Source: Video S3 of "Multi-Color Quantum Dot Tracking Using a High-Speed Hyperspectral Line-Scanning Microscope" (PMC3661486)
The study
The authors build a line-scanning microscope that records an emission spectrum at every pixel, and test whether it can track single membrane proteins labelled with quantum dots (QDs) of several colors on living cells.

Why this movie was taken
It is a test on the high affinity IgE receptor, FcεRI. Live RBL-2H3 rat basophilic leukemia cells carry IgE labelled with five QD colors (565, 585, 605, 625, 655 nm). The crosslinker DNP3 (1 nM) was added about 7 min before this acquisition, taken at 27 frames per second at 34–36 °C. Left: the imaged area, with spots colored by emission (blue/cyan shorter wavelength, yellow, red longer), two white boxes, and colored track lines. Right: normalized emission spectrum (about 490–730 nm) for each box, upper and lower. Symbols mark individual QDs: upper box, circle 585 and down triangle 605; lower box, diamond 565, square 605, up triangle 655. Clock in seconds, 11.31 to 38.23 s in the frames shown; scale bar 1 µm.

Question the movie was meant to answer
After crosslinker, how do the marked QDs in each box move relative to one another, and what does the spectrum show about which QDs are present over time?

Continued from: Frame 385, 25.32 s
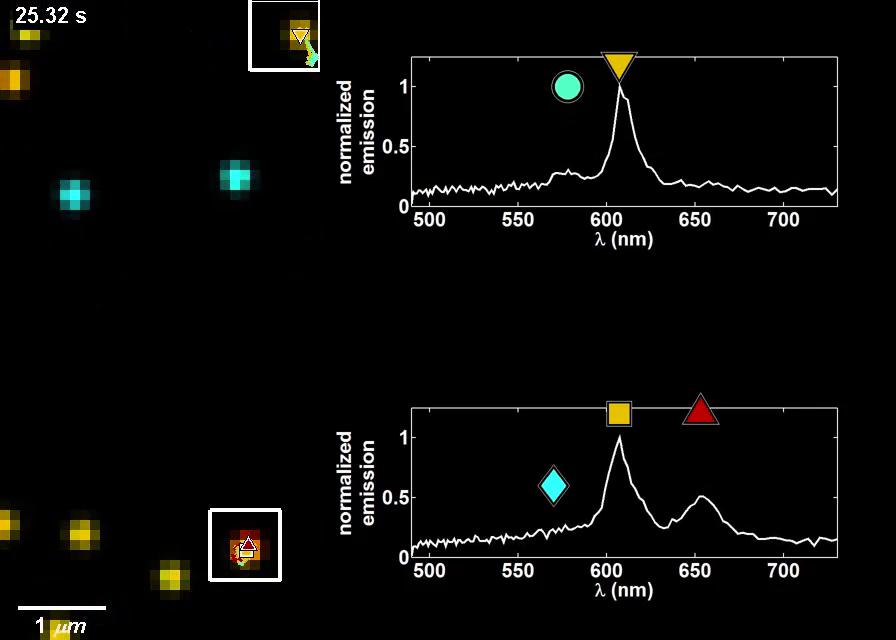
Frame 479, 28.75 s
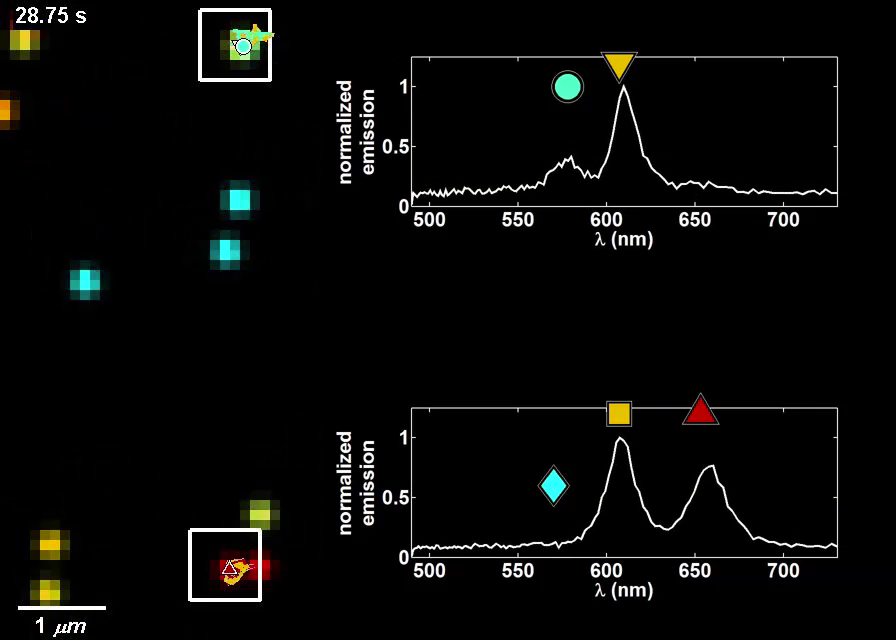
The field-edge pair now gives the strongest evidence of linkage so far. The 585- and 605-labelled receptors travel about 0.6 µm inward by 27.07 s, turn back by 27.65 s, then move inward again, leaving closely overlapping tracks. At 28.75 s both markers coincide well clear of the edge, with a 585 shoulder near 0.4, so clipping no longer confuses the result. Such a shared reversal fits receptors held together by DNP3 better than chance co-diffusion. It also shows that a small aggregate can remain mobile.

The lower aggregate moves only about 0.3 µm. Its 655 QD goes dark after 25.54 s, its peak falling below 0.2 while 605 dims only briefly, and it is marked on the 605 QD again at 26.05 and 26.27 s as its peak recovers to about 0.8. The 565 QD also returns: it is marked among its partners at 26.34, 26.56 and 26.78 s, so its earlier absence was probably a dark state. It is then unmarked, and its shoulder has almost gone by 28.75 s; another long dark state is possible, but release cannot be excluded. By 28.75 s a second 655-like receptor lies about 0.35 µm away, so the 655 peak is ambiguous.

Two mid-field 565-like receptors approach to 0.3 µm or less, then lie 0.6 µm apart: another encounter.

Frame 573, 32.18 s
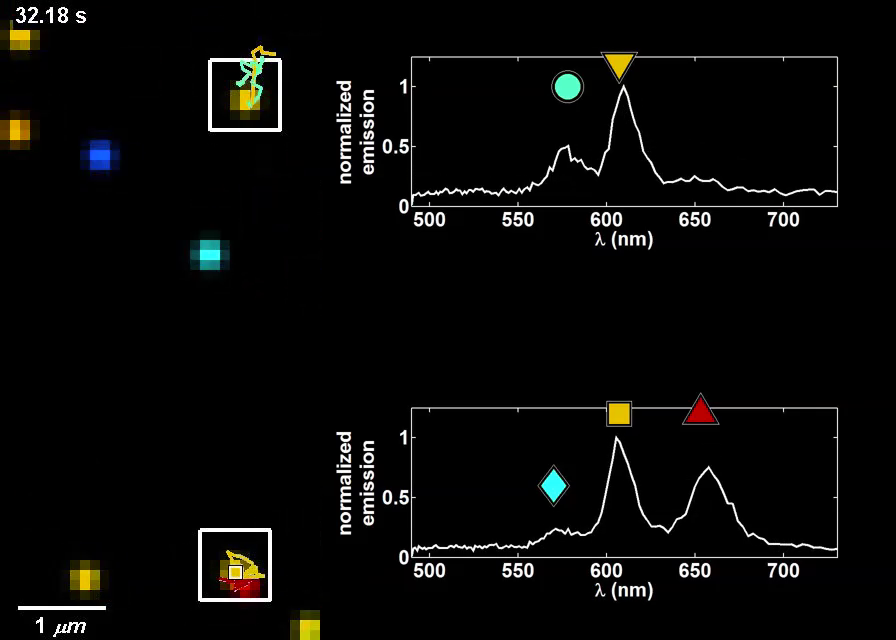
The upper pair repeats its shared reversals, while the lower aggregate gives its strongest challenge to a tight link. In the upper box, the 585- and 605-labelled receptors move about 0.4 µm deeper by 30.6 s, come back toward the edge by 31.3 s, then run about 0.6 µm inward again by 32.18 s, leaving entwined tracks. The 585 shoulder nearly vanishes at 31.01 s, yet by 31.59 s its marker is back on the pair, its peak about equal to 605 in a weak, noisy spectrum. A blinking QD on a still-linked receptor explains this better than unbinding and rebinding.

In the lower aggregate, the 605 marker repeatedly lies 0.3–0.4 µm from the 655 QD between 30.35 and 31.01 s, then rejoins it by 31.08 s. This exceeds the usual 0.1 µm scatter and is too far for one small DNP3 bridge. The 605 QD may have detached briefly and been recaptured, may be joined through unlabelled receptors, or may share a confining domain with 655; alternatively, another 605-like receptor passed while the bound one was dark. The distinct 605-like neighbour about 0.8 µm away is visible during the excursion, so a switch to that receptor is unlikely. The 565 QD, unmarked for nearly 5 s, is marked with its partners at 31.59 s as a shoulder near 0.2 returns, which makes the release considered at 28.75 s unlikely. The group itself drifts only about 0.1–0.2 µm.

In mid-field, a 565-like and a 605-like receptor come within 0.3 µm at 30.57 s, but the likely pair is about 0.9 µm apart by 30.94 s: another encounter.

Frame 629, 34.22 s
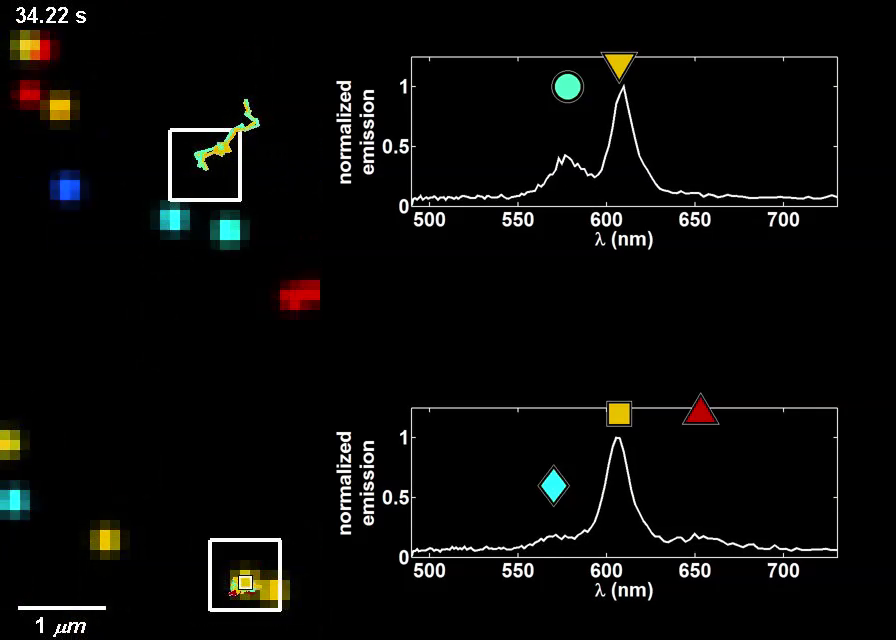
The field-edge pair now makes its longest clear run inside the field, strongly favouring DNP3-linked receptors. The 585 and 605 markers overlap at 32.47 and 33.20 s, and their tracks bend together over about 0.8 µm by 34.15 s. About half of that distance is covered between 32.47 and 32.90 s, so a linked pair can still diffuse quickly. The 585 shoulder nearly vanishes near 32.8 s and again from 33.2 to 33.8 s, while 605 is still tracked, then returns to 0.4, as blinking would give. At 34.22 s both QDs are dark; the persistent spectrum does not establish their current emission.

The lower aggregate drifts only about 0.15 µm, perhaps because it is larger or locally confined. Its 655 peak falls from nearly 0.9 to 0.25, then to about 0.15, and its marker is absent after 32.83 s. Blinking is likeliest, but a 655-like receptor 0.8 µm away at 32.90 s leaves release possible. The 565 QD is marked several times up to 34.07 s. At 34.22 s a separate 605-like receptor lies 0.3 µm from the marked 605 QD, so a neighbour of the same colour can come close enough to confuse the 605 signal.

Two mid-field 565-like receptors separate from 0.3–0.4 to 0.65 µm, suggesting another encounter.

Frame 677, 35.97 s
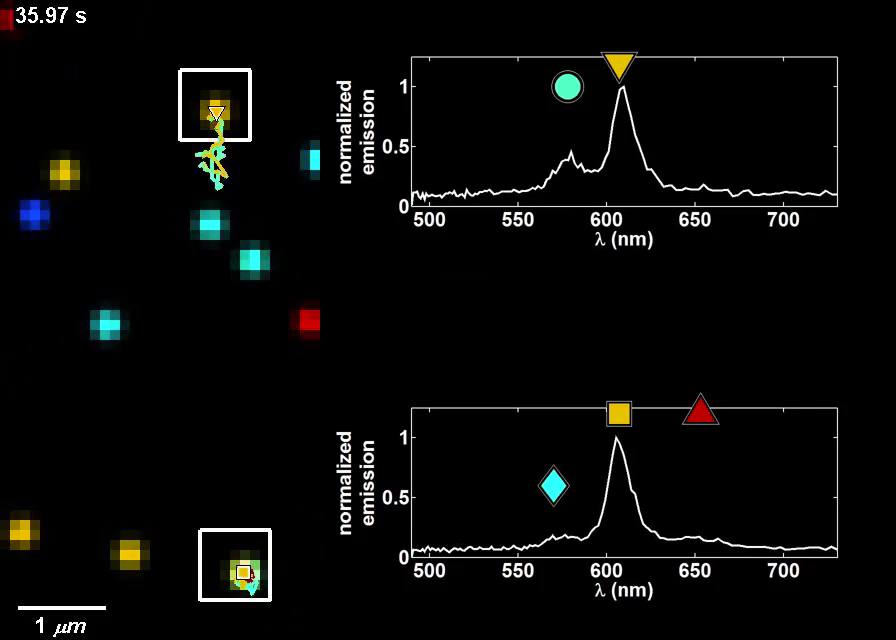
The field-edge pair reverses direction again and stays together, as expected for receptors bridged by DNP3. During its dark moments near 34.5 and 34.8 s, the 585 and 605 tracks still lengthen between images, so the QDs are blinking rather than lost. They first move about 0.3 µm farther inward by 34.73 s, then turn back and retrace about 0.85 µm by 35.97 s. Both markers coincide at 35.02 s, the 585 marker appears at 35.39 s and 605 nearly at the same place at 35.68 s; by 35.97 s the two tracks run along the same path. The 585 shoulder rises to nearly 0.7, falls to 0.2 and recovers, fitting blinking.

The lower aggregate drifts only about 0.1 µm. Its 565 QD is marked repeatedly, so it is still associated. The 655 QD, unmarked for about 2.4 s, is marked again at 35.24 s within 0.1 µm of 605, and its peak matches 605 by 35.39 s. This fits blinking, but a 655-like receptor lies 0.65 µm away at 35.68 s and the peak collapses by 35.97 s, so a passing neighbour or release also remains possible. A 605-like neighbour meanwhile lingers 0.3–0.6 µm away and may add to the 605 signal.

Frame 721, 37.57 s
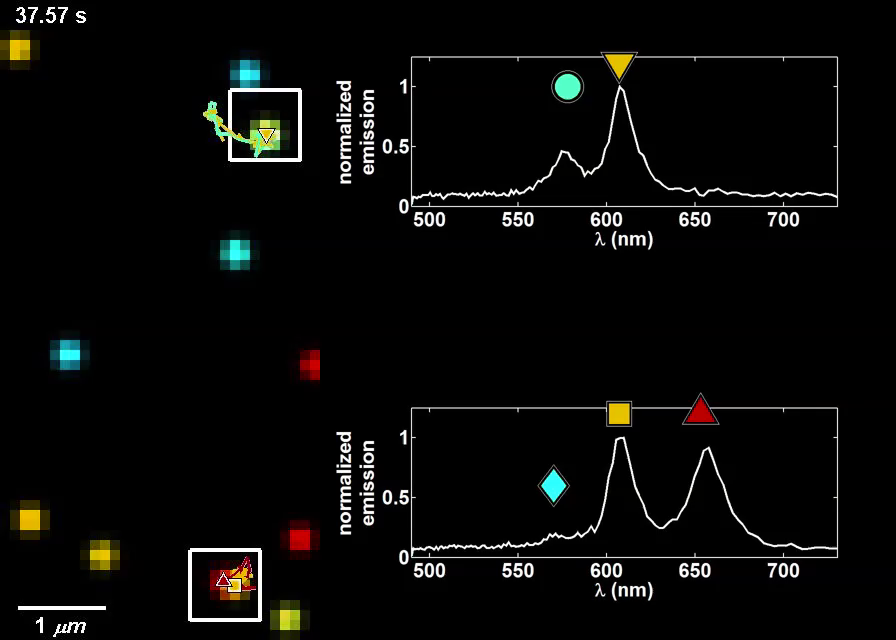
The field-edge pair takes a new course as one unit, as expected if DNP3 still bridges its two IgE-receptor complexes. The 585- and 605-labelled receptors move about 0.5 µm roughly parallel to the field edge between 36.26 and 36.77 s, leaving overlapping tracks with both markers together at 36.55 and 36.77 s, then wander within about 0.2 µm. The 585 shoulder stays near 0.35–0.45 even when only 605 is marked. The brief fast run could be ordinary diffusion.

The lower aggregate has probably kept its 655-labelled receptor, which weakens the release option left open at 35.97 s. The 655 peak is back at 0.85 by 36.12 s, briefly exceeds 605 near 36.3 s and otherwise stays at about 0.75–1.0, with 605 and 655 no more than about 0.2 µm apart. At 37.57 s a separate 655-like receptor lies about 0.9 µm away, so it is not supplying the signal. The 565 QD is marked only once, at 36.92 s, about 0.15 µm from 655, so it too has probably stayed but is mostly dark.

Two mid-field 565-like receptors approach, separate to about 0.5 µm, then meet again: repeated encounters rather than stable linkage.

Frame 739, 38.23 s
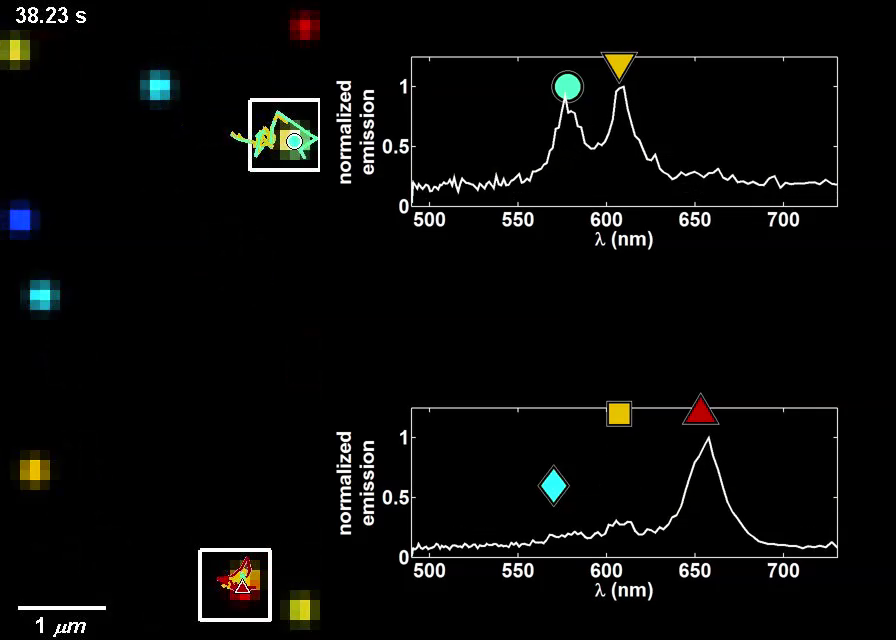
The field-edge pair swings outward and probably stays linked. The 585 marker coincides with mixed 585/605 emission about 0.25–0.3 µm away at 37.79 s. A 585-like signal then heads for the edge alone, leaves view by 38.01 s, and is back inside at 38.09 s with mixed 585/605 emission on the same spot. At 38.23 s 605-like emission again lies within about 0.1 µm of the 585 marker. The excursion itself shows little 605, so joint motion is inferred from the return. The 585 peak climbs to nearly match 605, probably because 605 blinks or is clipped; it does not show recruitment of another receptor.

The lower aggregate drifts only about 0.15 µm. Its 565 QD is marked again at 37.87 s, supporting continued association. The 605 peak falls to 0.3, yet 605-like emission still lies beside 655 at 38.23 s, so blinking is likelier than release. Another 655-like receptor is seen separately at 38.01 s.

Overall, repeated shared motion supports a mobile pair and a slower trio; the spectra show which QDs emit, not which receptors remain bound.

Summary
IgE held by FcεRI normally diffuses with its receptor in the mast-cell membrane. DNP3 can bridge several IgE-receptor complexes; in other work, such aggregates trigger Lyn and Syk signalling, and cross-linked receptors slow down [PMC6170560]. Here, about 7 min after DNP3, two candidate aggregates persist among receptors that mostly meet briefly and part.

The lower group stays within roughly 0.6 µm from 11.31 to 38.23 s and ends close to where it began. It is first a 565–605 pair with a wandering 655-like neighbour; a 655 QD is marked on it only from 14.45 s. Its members then repeatedly darken and reappear together. It diffuses at roughly 0.003 µm²/s over seconds.

The upper 585–605 pair is ambiguous at the field edge at first, but overlaps from about 13.6 s. It moves inward and back by 27.65 s, reverses again near 31.3 s, runs about 0.8 µm by 34.15 s, retraces 0.85 µm by 35.97 s and takes a new course at 36.26–36.77 s. It diffuses at about 0.03 µm²/s, still slower than most separate receptors here (very roughly 0.05–0.09). By contrast, two 565-like receptors came within 0.2 µm at 18.31 s, then lay 0.7 µm apart 0.2 s later. Signalling and degranulation were not measured.

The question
The movie answers this partly. The 585 and 605 QDs share paths and reversals, most clearly at 28.75, 32.47–33.20 and 36.55–36.77 s, strongly suggesting linkage. In the lower box, QDs marked together typically lie about 0.1 µm apart, close to their own image-to-image scatter, while drifting slowly (565–605 at 11.31, 19.92 and 31.59 s; 605–655 from 14.45 s; 565–655 at 16.34 and 32.03 s). The exception is 30.35–31.01 s, when 605 lies up to 0.4 µm from 655 before rejoining it, so a tight trio is less certain than the pair.

The spectra show peaks near 578 and 605 nm above, and near 570, 605 and 655 nm below. The weak 565 and 585 shoulders partly reflect dimmer QDs [PMC3498293]. Heights vary, probably mainly through blinking, but the large 655 peak before 13.3 s came largely from the unmarked neighbour, falling when it left. At 22.76 s 655 is nearly absent; at 32.18 s it is strong. Because of normalization, persistent plots, neighbours and edge clipping, peak height cannot count receptors. The authors' Video S5 shows that receptors on another cell diffuse at about 0.25 µm²/s untreated and 0.1 after DNP-BSA, but no untreated two-colour control shows that DNP3 caused these associations.

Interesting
1. The trio diffuses about tenfold more slowly than the pair, more than one extra labelled receptor should explain. It may contain unlabelled receptors or be hindered by cortical actin. Its spread keeps growing between 4 and 8 s, so a fixed cage is not required. Confidence in the difference is moderate; in the cause, low. Image actin alongside the QDs, depolymerize it, and compare many aggregates of known size.

2. The pair makes fast runs (about 0.45 µm within 0.43 s near 32.5 s; 0.5 µm near 36.5 s) between local wandering. Compartment hopping is possible, but its mean squared displacement grows almost in proportion to time from 0.1 to 8 s, and a few such runs are expected by chance, so ordinary diffusion is likelier. Confidence is moderate, from one track. Compare step distributions with simulated Brownian motion and with untreated receptors.

3. The 605 marker leaves the 655 QD by 0.3–0.4 µm at 30.35–31.01 s, too far for one small DNP3 bridge and beyond the usual scatter, then returns. It may have detached and been recaptured, shared a confining domain, or been joined through unlabelled receptors; a passing 605-like receptor is also possible. Confidence is low. Add excess monovalent hapten and see whether such separations become permanent.

